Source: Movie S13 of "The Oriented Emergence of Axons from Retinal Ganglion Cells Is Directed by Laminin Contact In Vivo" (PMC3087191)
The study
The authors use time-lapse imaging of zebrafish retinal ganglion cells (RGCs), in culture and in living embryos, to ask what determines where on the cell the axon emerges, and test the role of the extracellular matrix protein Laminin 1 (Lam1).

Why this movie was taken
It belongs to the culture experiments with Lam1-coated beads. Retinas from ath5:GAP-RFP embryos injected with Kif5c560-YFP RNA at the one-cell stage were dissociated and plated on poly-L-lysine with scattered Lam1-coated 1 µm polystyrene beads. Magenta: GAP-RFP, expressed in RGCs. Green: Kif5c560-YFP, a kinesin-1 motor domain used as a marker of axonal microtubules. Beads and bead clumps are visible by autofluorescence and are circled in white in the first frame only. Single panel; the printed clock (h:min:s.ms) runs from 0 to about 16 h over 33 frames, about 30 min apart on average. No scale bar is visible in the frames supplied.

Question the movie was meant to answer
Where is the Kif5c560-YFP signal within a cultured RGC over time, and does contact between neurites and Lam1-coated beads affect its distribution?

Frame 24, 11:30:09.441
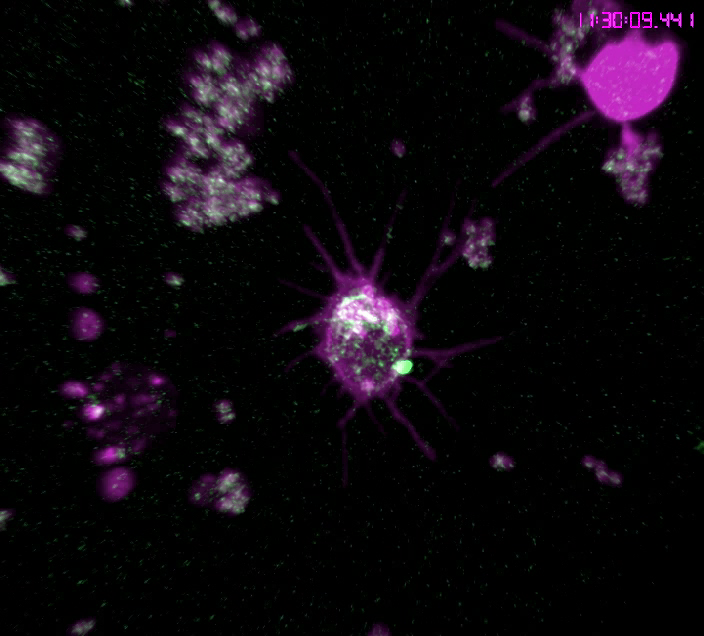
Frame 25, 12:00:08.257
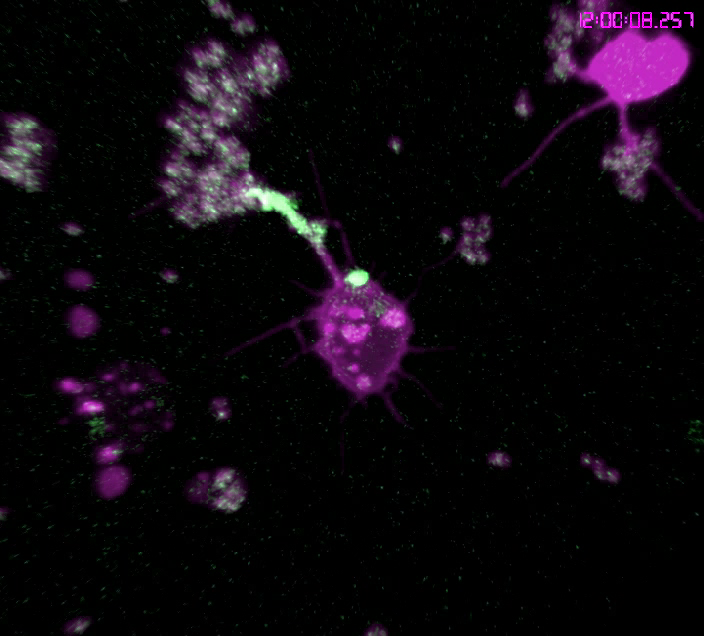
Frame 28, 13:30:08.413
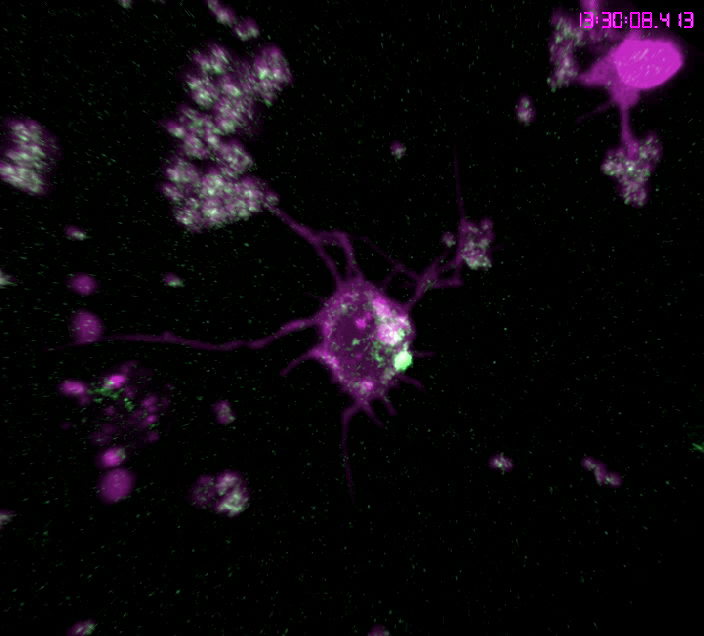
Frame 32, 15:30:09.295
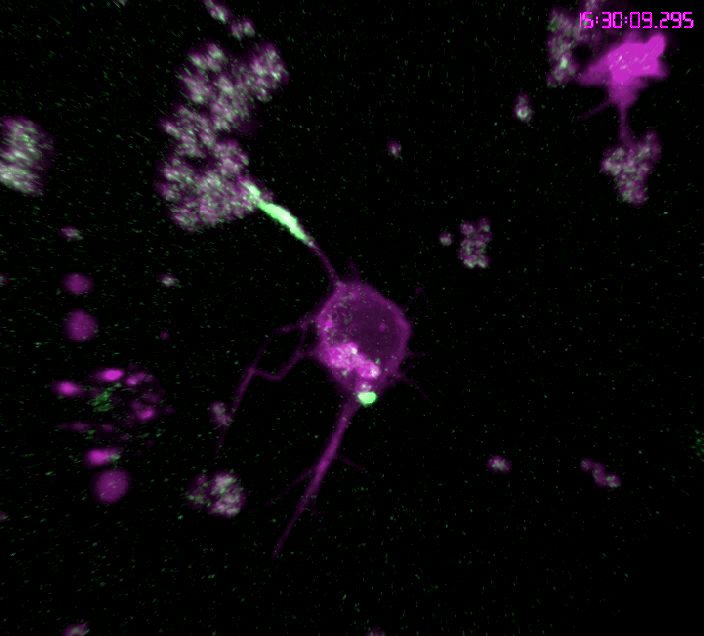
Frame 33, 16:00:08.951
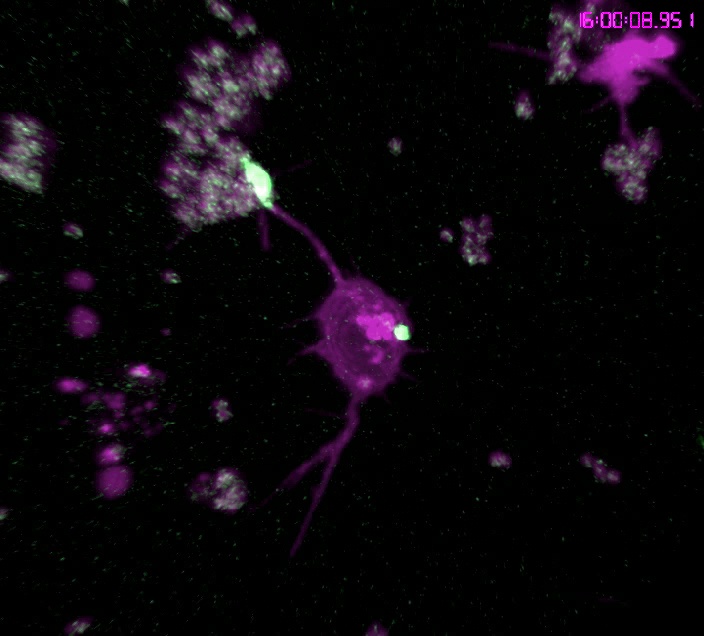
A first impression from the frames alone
After about 12 h the motor pool discharges almost whole into one Lam1-contacting neurite, returns to the soma, and does so again at alternating sites. The frames show the motor in the clump neurite (12:00-12:30), back in the soma (13:00-13:30), in the cluster neurite (14:00), mostly in the soma (14:30), partly at the cluster (15:00), and in the clump neurite again (15:30-16:00). At its peaks the soma is nearly cleared, so this resembles a switch or relaxation oscillation rather than gradual capture. The clump neurite is refilled about 3 h after it emptied, and its contact seems to last as a thin thread, so the site may keep some memory. Transient visits of this motor domain to several neurites are known in other neurons. Repeated near-total exchange between a few adhesive sites is not explained by a simple 'Lam1 captures the motor' model. Competition for a limited pool is inference.

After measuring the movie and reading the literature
Axon-marking motor shuttles between two laminin-touching neurites
In one cultured zebrafish retinal neuron, a motor protein that marks future axons left the cell body almost completely for a laminin-touching branch twice, with a return and two smaller visits to a second branch in between, which the source paper already shows and describes.

Two things cannot be tested with these movies: whether laminin causes the targeting in this cell, since no Kif5c560 cell with BSA-coated beads is available, and whether the switching is an oscillator, since there are only four episodes at 30 min sampling.

A kinesin-1 motor domain that marks axonal microtubules wanders in young neurons before settling in the future axon. In this one cell the wandering is real. The soma's share of the motor runs 0.97, 0.09, 0.02, 0.99, 0.99, 0.33, 0.98, 0.73, 0.20, 0.01 over frames 24-33. What leaves the soma appears in the neurite on the large clump (0.90-0.98, later 0.80-0.99) or the one on the small cluster (0.66, then 0.26). Near-total discharge occurs in 2 of 4 episodes, both at the clump, and return is seen after one of these; the movie ends during the other. Both sites are never loaded together (0 of 6 loaded frames). The total falls during the movie and the display is saturated, so shares are approximate and the pool is not strictly conserved.

Discharge and refilling do not need laminin beads. In Movie S1B the soma share falls to 0.24, climbs to 0.96 and falls to 0.01. On a laminin border (S15) it falls to 0.73, recovers to 0.96, then stays at 0.05 or less from frame 32 through frame 37. In these cells several neurites are loaded together in at least 5 of 21 and 4 of 17 frames, against a general one-winner rule.

Laminin bias is plausible, as all six loaded frames involve bead-touching neurites. But before 12 h a neurite appears to touch the cluster in 8 of 24 frames (projection) with 0.01 or less of the motor there. Contact alone is not always enough.

The paper reports the finding: with several contacts the motor accumulates 'often only in one neurite at a time' and oscillates between them. Fig 7B is this cell at hourly steps, so this is Movie S14. Fig 1C shows cycling without beads; Fig 5C's BSA-bead control lacks the motor label. The same switching via the cell body is known in hippocampal neurons, linked to actin waves (PMC4805541) or microtubule flow (PMC9635826).

What remains is detail: per-frame shares, a soma return at 14:30 that the hourly figure skips, and motor-free contacts. Relaxation oscillation, limited-pool competition and site memory are inference, about 5% likely. Conclusion: ordinary Stage 2 cycling (about 95%), probably laminin-biased (about 75%), already in the source paper.

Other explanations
1. Pulses carried by waves of actin and microtubule polymerisation (PMC4805541): about 50% as mechanism and compatible with the best explanation. For: motor appears as elongated packets (frames 25, 29, 32). Untested: no actin marker; green bleeds into red, so neurite widening cannot be judged.
2. Loss of retrograde microtubule flow in one neurite at a time (PMC9635826): about 30%, compatible too, untested: no microtubule marker.
3. Relaxation oscillator, or Lam1 sites competing for a limited pool, with site memory: about 5%. For: 0 of 6 frames with both sites loaded. Against: S1B and S15 show several neurites loaded together (5 of 21 and 4 of 17 frames); total not conserved; no interval measurable; the cluster visits are partial.
4. Imaging artefact: under 2%. Soma loss is matched by neurite gain and reverses.
5. Bright blob mistaken for motor: excluded for frames 25-33 (it stays separate at the soma rim), but explains frames 11 and 14.

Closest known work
Nearest: PMC3087191 (source; passages and Figs 1, 5, 7 opened), same cell and same claim. PMC4805541 (passages opened): CA-KIF5C switches back and forth between one or more neurites via the cell body over many hours in rat hippocampal neurons, in pulses with actin waves; same behaviour, no Lam1 beads. PMC9635826 (passages opened): Kinesin-1 enriches transiently in a small, alternating subset of neurites; microtubule flow is the proposed control (abstract). Jacobson 2006: not opened, known only as cited. Left as new: only numbers for one cell (shares per frame, the 14:30 return, 8 motor-free contact frames).

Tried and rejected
First segmentation without dot removal and with a tight clump region gave soma shares of 0.26-0.34 at frames 26 and 33; corrected in a check. The first S1/S15 measure had a high background outside the soma and was redone. Frame 11 and 14 excursions rejected as motor visits. Neurite widening in red cannot be read because of bleed-through. No period fitted: 4 episodes at 30 min. Strict one-winner loading rejected as a general rule by S1B and S15.

